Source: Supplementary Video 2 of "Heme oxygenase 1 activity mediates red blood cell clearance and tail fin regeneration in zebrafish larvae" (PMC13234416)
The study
The authors cut the tail fin of anaesthetised zebrafish larvae at 72 hours post fertilization, follow immune and blood cells at the injury, and test what macrophages and the heme-degrading enzyme Hmox1 do in the response to injury.

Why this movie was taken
To watch macrophages and red blood cells together near the cut in one living larva, Tg(mpeg1:Dendra2; gata1a:DsRed), with no drug or depletion treatment mentioned. mpeg1:Dendra2 (green) marks macrophages. gata1a:DsRed (shown orange) marks red blood cells, but can also label other erythroid-lineage cells and thrombocytes. Colours are inferred from the fluorescent proteins. Single panel; a white dashed line, visible in the first frame, marks the amputation. The larva is mounted in agarose and filmed by widefield microscopy every 3 min from 6 to 10 hours post amputation; the printed clock is hh:mm after amputation. Playback is 5 frames/s; some file frames are repeats. Scale bar 100 µm.

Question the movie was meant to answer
How do macrophages and red blood cells near the injury behave over these hours, and do they interact, and if so how?

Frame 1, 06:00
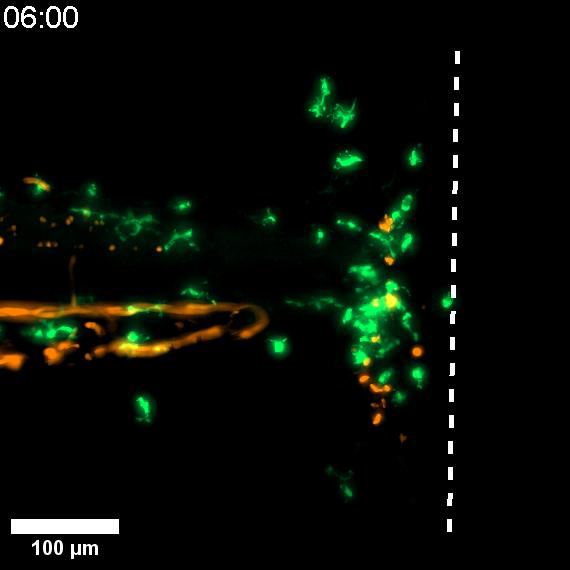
A tail-fin cut breaks tissue and can spill blood, and macrophages are the phagocytes that crawl in to clear debris and dying cells. Red cells normally stay inside the closed circulation, running tailward in the caudal artery and returning in the caudal vein. Outside it they become a load of haemoglobin, and a macrophage that digests them must handle the heme, which Hmox1 breaks down. The movie tests whether macrophages meet, engulf or carry these stray cells.

Six hours after the cut, blood fills a continuous artery-to-vein turn that ends about 170 µm short of the amputation line; the smooth DsRed streaks suggest flow blurred during exposure, so circulation probably persists. Beyond the turn, separate round or clumped DsRed-positive bodies lie outside any visible vessel, probably red cells lost in the injury, though thrombocytes can carry this label too. Macrophages have already gathered densely among them, while others, some branched, remain scattered along the trunk and fin. Several DsRed bodies overlap the Dendra2 signal inside the cluster, which fits uptake, but in widefield a red cell above or below a macrophage would look the same. Shared movement, or DsRed breaking up within one macrophage, would be stronger evidence.

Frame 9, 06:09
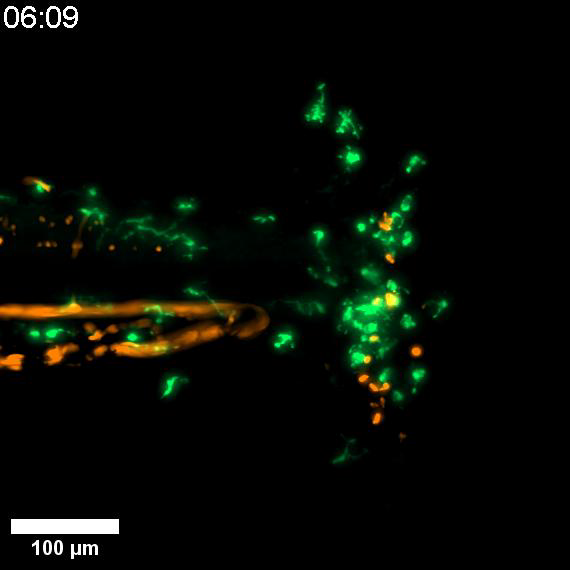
Macrophages are actively crawling and probing, while the stray DsRed-positive bodies stay put. The macrophage below the vein stretches out and travels roughly 30 µm toward the wound, about 3 µm/min, a pace that fits crawling. Above the artery, another macrophage extends a thin process toward the vessel turn, probably sampling its surroundings. Macrophages in the fin fold and at the wound edge change shape with little net travel, as cells surveying locally would.

In the cluster, macrophages rearrange around DsRed bodies that barely shift, including the brightest ones overlapping Dendra2. These bodies are therefore not being swept along by blood and may be lodged in tissue or held by macrophages. No DsRed body clearly moves with a macrophage or breaks up, so uptake remains unproven.

The blood column keeps changing its streaks, and DsRed shifts position along the intersegmental vessel above the artery, which supports continued, perhaps intermittent, flow upstream of the injury.

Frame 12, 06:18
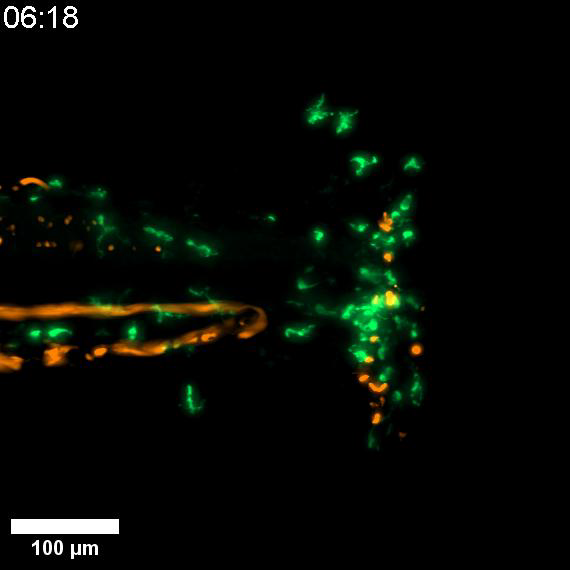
Macrophages keep converging on the wound, stretching, rounding up and stretching again as they crawl. The cell below the vein compacts, then elongates in a new direction, covering about 20 µm. The cell just beyond the vessel turn lengthens toward the cluster. In the ventral fin, a branched macrophage moves about 25-30 µm to just below the lowest stray DsRed bodies. Debris or damage signals may be guiding it, but contact isn't resolved.

Most stray DsRed bodies hold position, including those overlapping Dendra2. Near the ventral edge of the cluster, adjacent lobes become one crescent, suggesting soft cells or clumped fragments being deformed or pressed together. No macrophage clearly encloses them, so this isn't evidence of engulfment.

Red cells fill the intersegmental vessel from the artery by 06:12, and most signal is gone by 06:18, strengthening the case for intermittent perfusion. The venous column also thins and shows cell-sized bodies, probably reflecting fewer or slower red cells.

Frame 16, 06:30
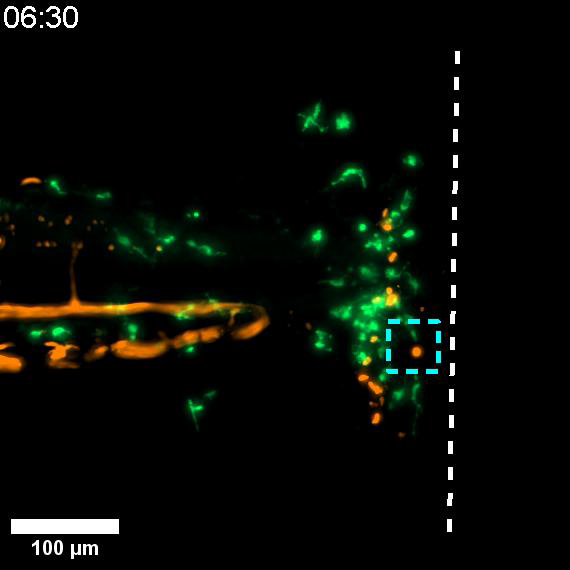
Macrophages keep gathering on the wound, and some DsRed-positive material is now being reshaped where they crowd it. Two macrophages between the vessel turn and the cluster advance roughly 15-25 µm woundward. At the dorsal end of the cluster, a lobed DsRed clump resolves into a slim upper piece and a rounder lower one, with Dendra2 signal between them by 06:30. Macrophages may be pulling it apart or starting to engulf it, but passive rearrangement and overlap in depth remain possible. The round body below it looks two-lobed at 06:24-06:27, then forms one oblong, so it hasn't clearly broken up.

The boxed DsRed-positive cell nearest the cut stays round and isolated, with a thin macrophage close by but no clear contact. The macrophage that had reached the lowest stray bodies is no longer visible there, so that approach led to no evident uptake.

Small DsRed bodies appear beyond the turn, one apparently drifting about 30 µm woundward, possibly blood cells escaping or entering a fine vessel. Red cells briefly occupy channels between artery and vein, then an intersegmental vessel refills, consistent with intermittent perfusion.

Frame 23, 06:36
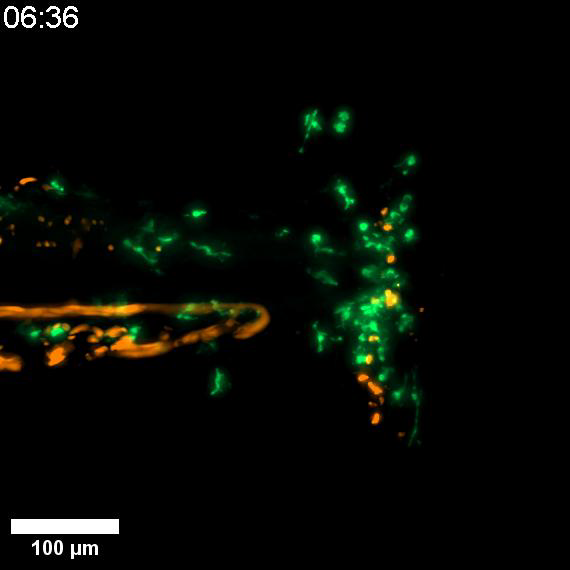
The isolated DsRed-positive cell nearest the cut disappears abruptly. At 06:33 it is still round and bright but about 6 µm more ventral, just as the thin macrophage process beside it draws back; by 06:36 it is gone, leaving at most faint specks. Macrophages nearby do not visibly enclose it, and none takes on a comparable DsRed body. Rupture of a red cell, releasing haemoglobin and DsRed, would fit this speed; engulfment should initially preserve the signal inside a macrophage. Detachment or leaving focus remains possible.

Most DsRed bodies in the cluster persist among shifting macrophages, so this loss is not general clearance. The dorsal clump is the exception: it loses over a quarter of its DsRed between 06:30 and 06:36 as its middle, overlapped by Dendra2, fades and the slim and rounder pieces part. Macrophage breakdown would fit, but tilting could mimic it. The branched ventral macrophage crawls roughly 30 µm toward the vein and wound, elongating and then compacting.

Upstream, red cells extend farther up the intersegmental vessel at 06:33, then largely leave it. By 06:36 they occupy channels between artery and vein, some bordering a rounded macrophage. This is probably blood rerouting through the venous plexus, with contact but not uptake suggested.

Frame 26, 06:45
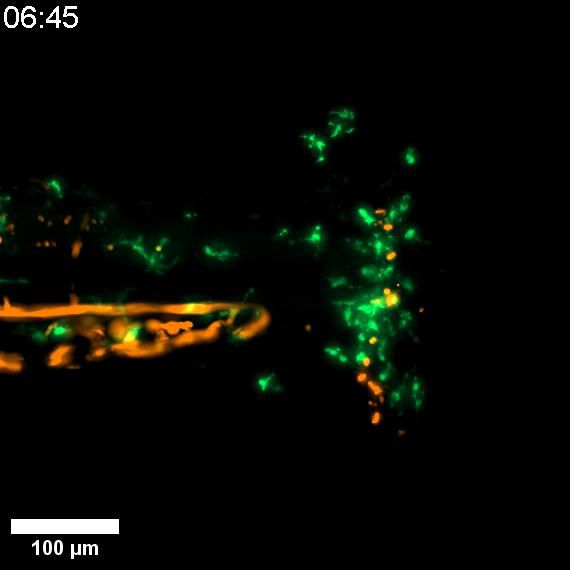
Blood is switching routes upstream of the wound. By 06:42 the channels between artery and vein have largely emptied while red cells fill the intersegmental vessel; by 06:45 that column has retreated to a stub and residual cells, and the channels are packed again. Shifting pressure or transient plugging by red cells probably drives this. A plexus macrophage overlaps DsRed only once blood returns, so overlap alone can't show uptake.

The ventral macrophage crawls about 45 µm woundward in 9 min, roughly 5 µm/min, stretching and then compacting. A dorsal macrophage rounds up and apparently joins the top of the cluster, while a wound-edge cell retracts its long process.

Most stray DsRed bodies stay put. A small piece now stands apart from the bright body overlapping Dendra2, possibly early fragmentation, though rotation would look similar. A new round DsRed body appears about 35 µm beyond the vessel turn, perhaps an escaped cell; no macrophage has clearly engaged it.

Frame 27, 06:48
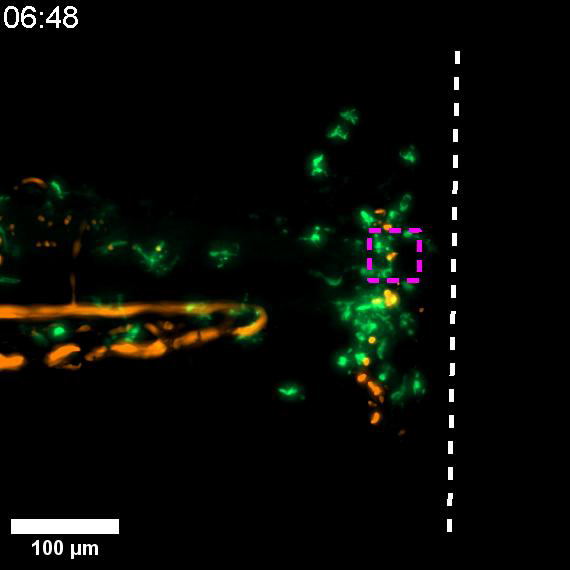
Another swing in blood routing exposes how misleading overlap can be. The packed channels between artery and vein largely empty within 3 min, and the venous column breaks into segments, while red cells stretch up the intersegmental vessel and an arc of DsRed appears dorsally, probably in the dorsal vessel. The plexus macrophage loses its bright DsRed overlap but stays in place, so that signal was passing blood, not cargo.

At the wound, the boxed DsRed body changes from a smooth oval to an angular, pointed shape without moving. A process from the macrophage just ventral reaches its near edge, and Dendra2 signal lies partly over it, so a macrophage is probably touching or tugging it. Collapse of the cell itself remains possible, and no Dendra2 outline encloses it. The small piece beside the brightest body again abuts it, weakening the earlier fragmentation reading. The DsRed body beyond the vessel turn vanishes with no macrophage on it, so it moved on, left focus or lysed.

The ventral macrophage elongates and covers about 24 µm woundward, roughly 8 µm/min, its fastest step recently. In the dorsal fin, one branched Dendra2 patch resolves into two, probably adjacent macrophages separating.

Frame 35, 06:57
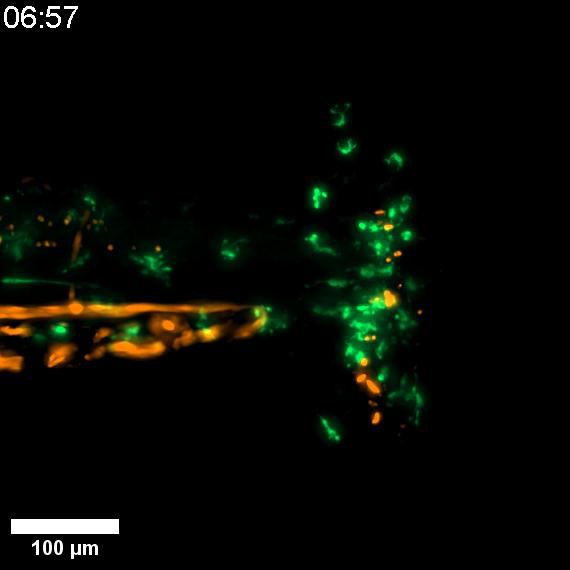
One stray DsRed-positive body divides at the wound, the clearest fragmentation so far. The body that had turned angular in the box still carries Dendra2 overlap at 06:51, loses it as it becomes two-lobed by 06:54, and is two small pieces about 10 µm apart by 06:57. Contact followed by splitting fits a macrophage pulling bites off a damaged red cell, but self-fragmentation, or two touching cells separating, remains possible. Deeper in the cluster, a round body lying over Dendra2 shows as two pieces about 6 µm apart at 06:57; a dumbbell-shaped body turning would look the same, so this is weaker evidence of division. The brightest clump persists.

The ventral macrophage travels about 50 µm in 9 min, turning ventrally toward the fin margin rather than into the cluster. A dorsal macrophage moves roughly 30 µm toward the midline.

DsRed thins at the vessel turn, where Dendra2 now overlaps, while round, cell-sized bodies appear upstream, suggesting slower distal flow.

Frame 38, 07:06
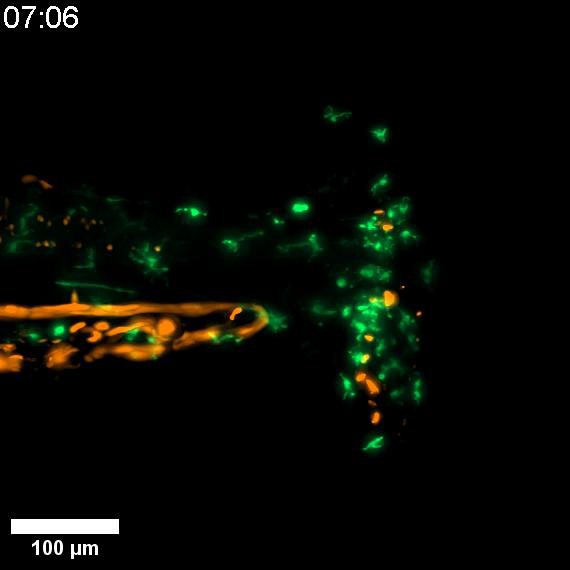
Near the wound, the breakup of the boxed body runs to completion. Its two small pieces are down to one by 07:00 and gone by 07:03, within about 9 min of becoming two-lobed, with no matching DsRed body in a neighbouring macrophage. Lysis or digestion would fit, though loss of focus remains possible. The pair deeper in the cluster is a single body again by 07:00, so it had probably rotated or deformed rather than divided. The brightest clump persists.

A macrophage about 60-70 µm long glides tailward just above the artery at 4-5 µm/min, its straight shape suggesting confinement along a tissue boundary. The ventral macrophage covers about 45 µm and now lies just below the lowest stray DsRed body, without clear contact.

Blood refills the vessel turn by 07:00, so the apparent slowing there was temporary. Red cells also refill the plexus, bending around resident macrophages, while the intersegmental column fills, then retreats to a stub.

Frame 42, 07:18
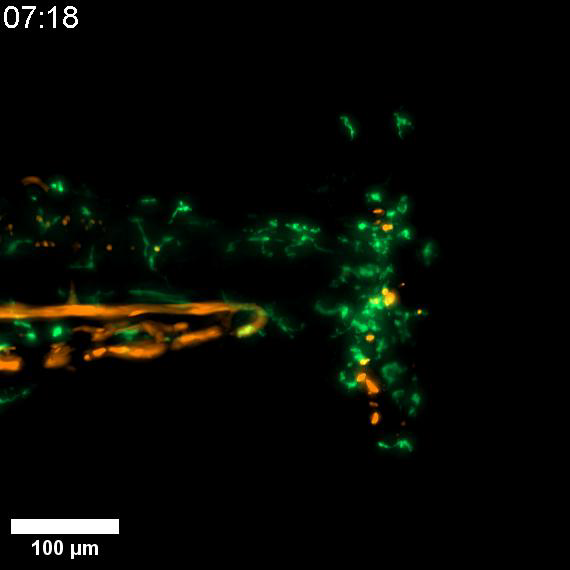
Macrophages are still advancing on the wound, and most stray DsRed bodies stay in place. The straight macrophage above the artery glides another 50-70 µm tailward, its rear moving faster than its front as it shortens, which supports crawling along a tissue boundary. The ventral macrophage stretches and moves roughly 20 µm toward the cut, past the lowest DsRed body, which remains intact: proximity alone doesn't trigger uptake. Dorsally, a compact macrophage spreads among branched neighbours.

In the cluster, a small lobe now stands out on the brightest clump, with stronger Dendra2 overlap, perhaps a piece being pinched off. Nearer the cut, a tiny DsRed speck gains Dendra2 signal around it, suggesting contact or early uptake. A ventral macrophage takes on a ring-like outline, possibly around a vacuole, but no DsRed fills it.

A macrophage moves along the vein to the vessel turn, overlapping the blood there from 07:15, probably on the vessel wall. Plexus channels and the intersegmental vessel keep filling and emptying.

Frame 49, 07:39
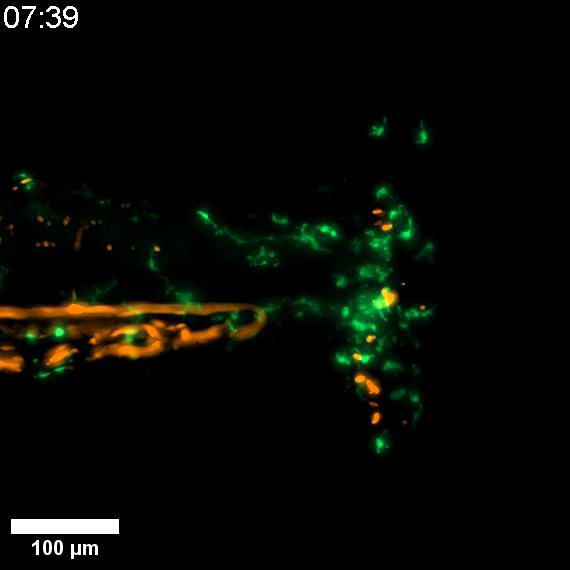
Macrophages keep moving woundward, but most stray red cells in the cluster still aren't visibly cleared. The two dorsal-fin macrophages advance about 20-30 µm, while a third near the trunk midline stretches toward its neighbours. The macrophage below the vein travels roughly 40 µm and settles along the vessel. Between the vessel turn and the cluster, thin macrophage processes now form a nearly continuous chain, probably several cells in transit.

The ventral macrophage instead rounds up just below the lowest DsRed body, which stays intact. Persistent stray bodies suggest slow clearance or poor recognition of intact cells. The lobe on the brightest clump stays distinct with Dendra2 signal capping it, so it is probably a separate piece. Beside the clump, a rounded macrophage closes over a smaller DsRed body, which looks dimmer and lies within the Dendra2 outline by 07:39. This looks more like uptake than earlier overlaps, though a macrophage above or below it could look the same. Another small body shifts about 7 µm while flanked by macrophages, perhaps being pulled.

At the turn, Dendra2 overlap fades as the macrophage repositions, consistent with wall contact rather than uptake. The macrophage above the artery stops gliding and branches, while the intersegmental vessel keeps filling and emptying.

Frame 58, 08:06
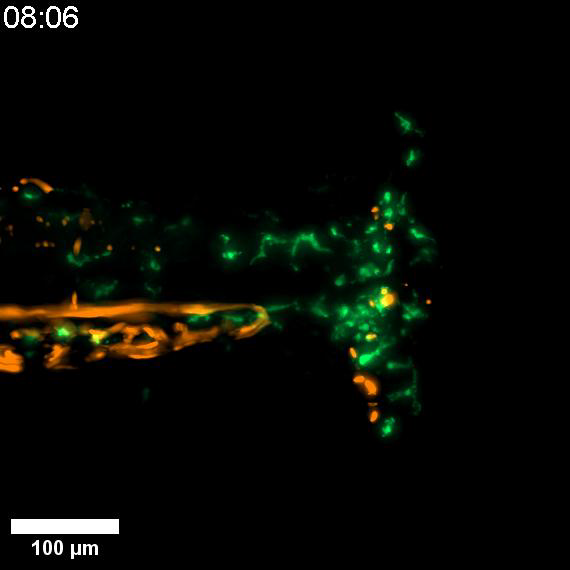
Macrophages keep patrolling toward and around the wound, while most stray DsRed-positive bodies remain uncleared two hours into filming. A branched macrophage crawls about 70 µm tailward through the trunk, 2-3 µm/min, and stops across the intersegmental vessel, perhaps responding to the vessel wall. Two dorsal-fin macrophages meet, form a brief ring-like outline near 07:57, then part, suggesting contact without fusion. The ventral macrophage stretches, then moves roughly 15-20 µm up beside the lowest DsRed body, which stays intact.

In the cluster, the lobe on the bright clump now stands out as a small round piece overlapping Dendra2. The smaller body covered by a rounded macrophage stays faint until 07:45, then shows again at that cell's edge from 07:51, so it had been overlain or held, not digested. The body flanked by macrophages shifts another 6 µm headward by 07:48, then stops as they move off, which fits pulling. The dorsal bodies look smaller, possibly from gradual breakdown or tilt. The speck nearer the cut now stands clear of macrophage signal, weakening my early-uptake reading.

One plexus macrophage shifts about 25 µm headward; its DsRed overlap comes and goes with changing blood, so it probably isn't cargo.

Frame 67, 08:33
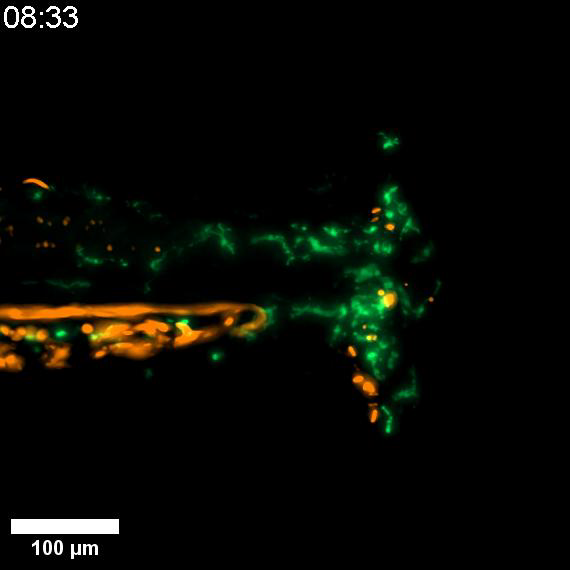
A macrophage is probably carrying DsRed for the first time in this movie. A small piece that sat beside the brightest clump shifts about 22 µm ventrally through the cluster between 08:24 and 08:30, up to 5 µm/min, while neighbouring bodies keep their places. That is macrophage crawling speed, and Dendra2 overlaps the piece at each step. No Dendra2 outline clearly encloses it, and it dims on the way, so its identity between frames isn't certain. The round piece on the clump persists, now slightly apart over Dendra2, and the oblong body below looks two-lobed, which rotation could also produce. The lowest DsRed body survives as the ventral macrophage elongates beside it.

Recruitment continues but isn't uniform. Along the trunk midline, branched macrophages advance roughly 20-40 µm tailward, with another arriving behind, making a nearly continuous file into the cluster. Just above the artery, one instead stretches and slides about 30 µm headward. The two dorsal-fin macrophages meet by 08:21 and are apart again at 08:27, again suggesting contact without fusion.

Upstream, the intersegmental column fades after 08:24 and its stub is gone by 08:33, while the plexus packs with rounded, cell-sized bodies. Red cells are probably slowing or piling up there, and the renewed overlap with plexus macrophages needn't be uptake.

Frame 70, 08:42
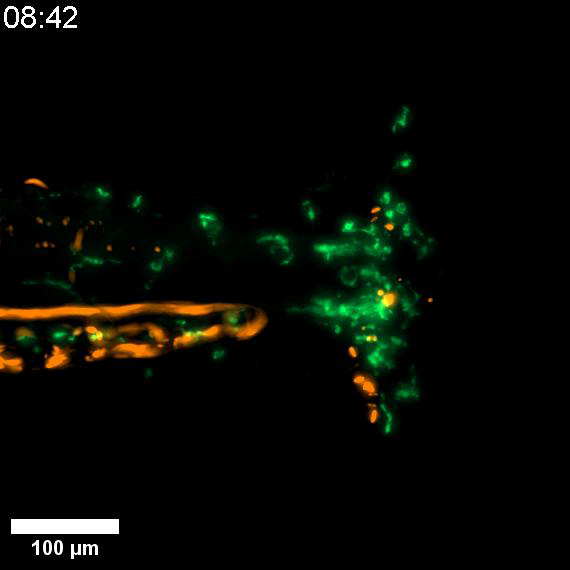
Macrophages are now spreading along the wound as well as entering it. The dorsalmost cell crawls about 20-25 µm farther dorsally along the fin, and another separates from the top of the cluster by 08:39 and follows, perhaps surveying the cut margin. Midline macrophages shorten and bunch together, so the file into the cluster breaks up. At the vessel turn, the Dendra2 signal shifts from the outer bend to inside the loop by 08:42, probably a macrophage repositioning along the vessel.

A thin wound-edge macrophage retracts from beside a tiny DsRed speck and leaves it behind, so that encounter brought no uptake. The small piece beside the brightest clump persists, still compatible with retention by a macrophage. Another macrophage shows a ring-like outline, possibly a vacuole, with no DsRed inside.

Red cells re-enter the intersegmental vessel at 08:36 and the plexus partly clears, so the pile-up was temporary. One plexus macrophage keeps its DsRed overlap as blood thins around it, perhaps holding a red cell.

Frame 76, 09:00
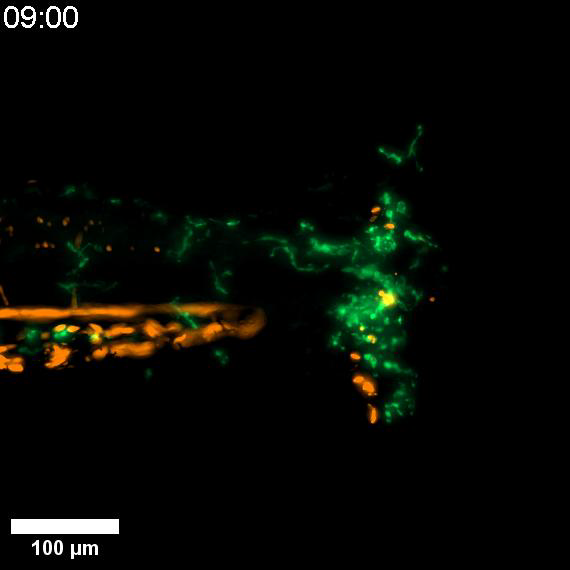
Macrophages are now moving away from the vessel turn as well as into the wound. The macrophage inside the loop crosses the artery between 08:45 and 08:54, led by a thin process, and enters the trunk about 40 µm away; a second stretches across the artery by 08:57. Neither visibly carries DsRed, so they are probably passing beside the vessel rather than removing red cells; in other larval injuries most migrating leukocytes crawl along the outside of vessels (PMC7604347).

The dorsal follower returns to the cluster's top by 08:51, then a cell emerges there and meets the dorsalmost macrophage by 09:00, suggesting repeated surveying. Midline macrophages stretch into a file again, while the long tail of the cluster below them draws in.

The brightest clump gains stronger Dendra2 overlap from 08:57, with its small piece still attached or close by. The overlap only matches that at 06:00 and the clump does not shrink, so a macrophage passing over it is as likely as engulfment. The piece that moved through the cluster holds its new place and gains Dendra2 signal, still fitting retention by a macrophage. The ventral macrophage leaves the lowest DsRed body intact and joins a wound-edge neighbour; that body now abuts the small DsRed piece just dorsal of it.

The plexus macrophage's DsRed overlap weakens and returns, so cargo remains unproven there. At the turn, DsRed dims at 09:00, possibly as fewer red cells pass.

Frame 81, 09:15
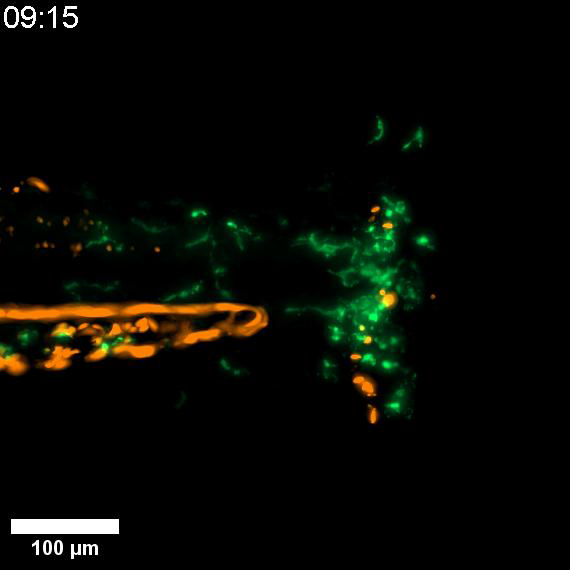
Macrophages keep passing beside a working circulation without visibly taking its red cells. The second macrophage finishes crossing the artery by 09:06, flattens against its dorsal side, then stretches along it by 09:12; its brief DsRed overlap at 09:03 doesn't travel with it. In the plexus, a macrophage that overlapped DsRed spreads with little DsRed in it at 09:06-09:09, and overlap returns as red cells pack around it, so cargo is less likely there. The vessel turn refills by 09:03, so its dimming was temporary, while the intersegmental vessel fills at 09:06 and is nearly empty by 09:15.

At the wound, the brightest clump becomes a smoother, round body with its small piece still alongside. Rounding could mean packing into a phagosome, but Dendra2 overlap weakens, so the stronger overlap at 09:00 was partly a macrophage passing over it. The lowest bodies remain intact.

The midline file draws into the cluster, while a thin process roughly 50 µm long extends back toward the vessel turn. The dorsal pair separates after contact.

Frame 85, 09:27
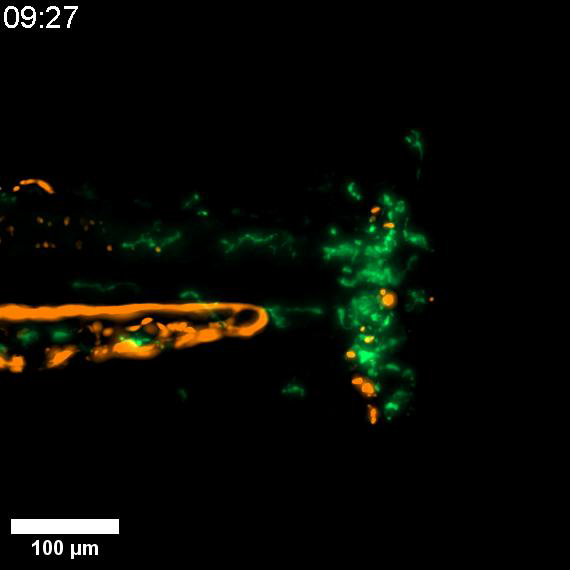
Plexus macrophages are handling passing blood as neighbours rather than prey. The macrophage strongly overlapping DsRed at 09:15 is nearly free of it by 09:18 and stays so, arguing against the cargo I suggested at 08:42. Red cells enter the intersegmental vessel from 09:18, form a column by 09:24 and largely leave by 09:27, so perfusion remains intermittent.

Macrophages meanwhile move both ways. The macrophage below the vein crawls about 60 µm woundward, roughly 5 µm/min, while a dorsal macrophage returns a similar distance toward the cluster's top. The thin process from the cluster reaches the vessel turn by 09:24, then parts from the cluster by 09:27. Either a macrophage is leaving the wound, or one descending from the trunk past the turn has met it; neither visibly carries DsRed.

The brightest clump and its small piece persist, still compatible with retention, and the lowest bodies remain intact. One smaller body just above them shifts about 5 µm and rounds up beside a macrophage, perhaps nudged, without clear engulfment.

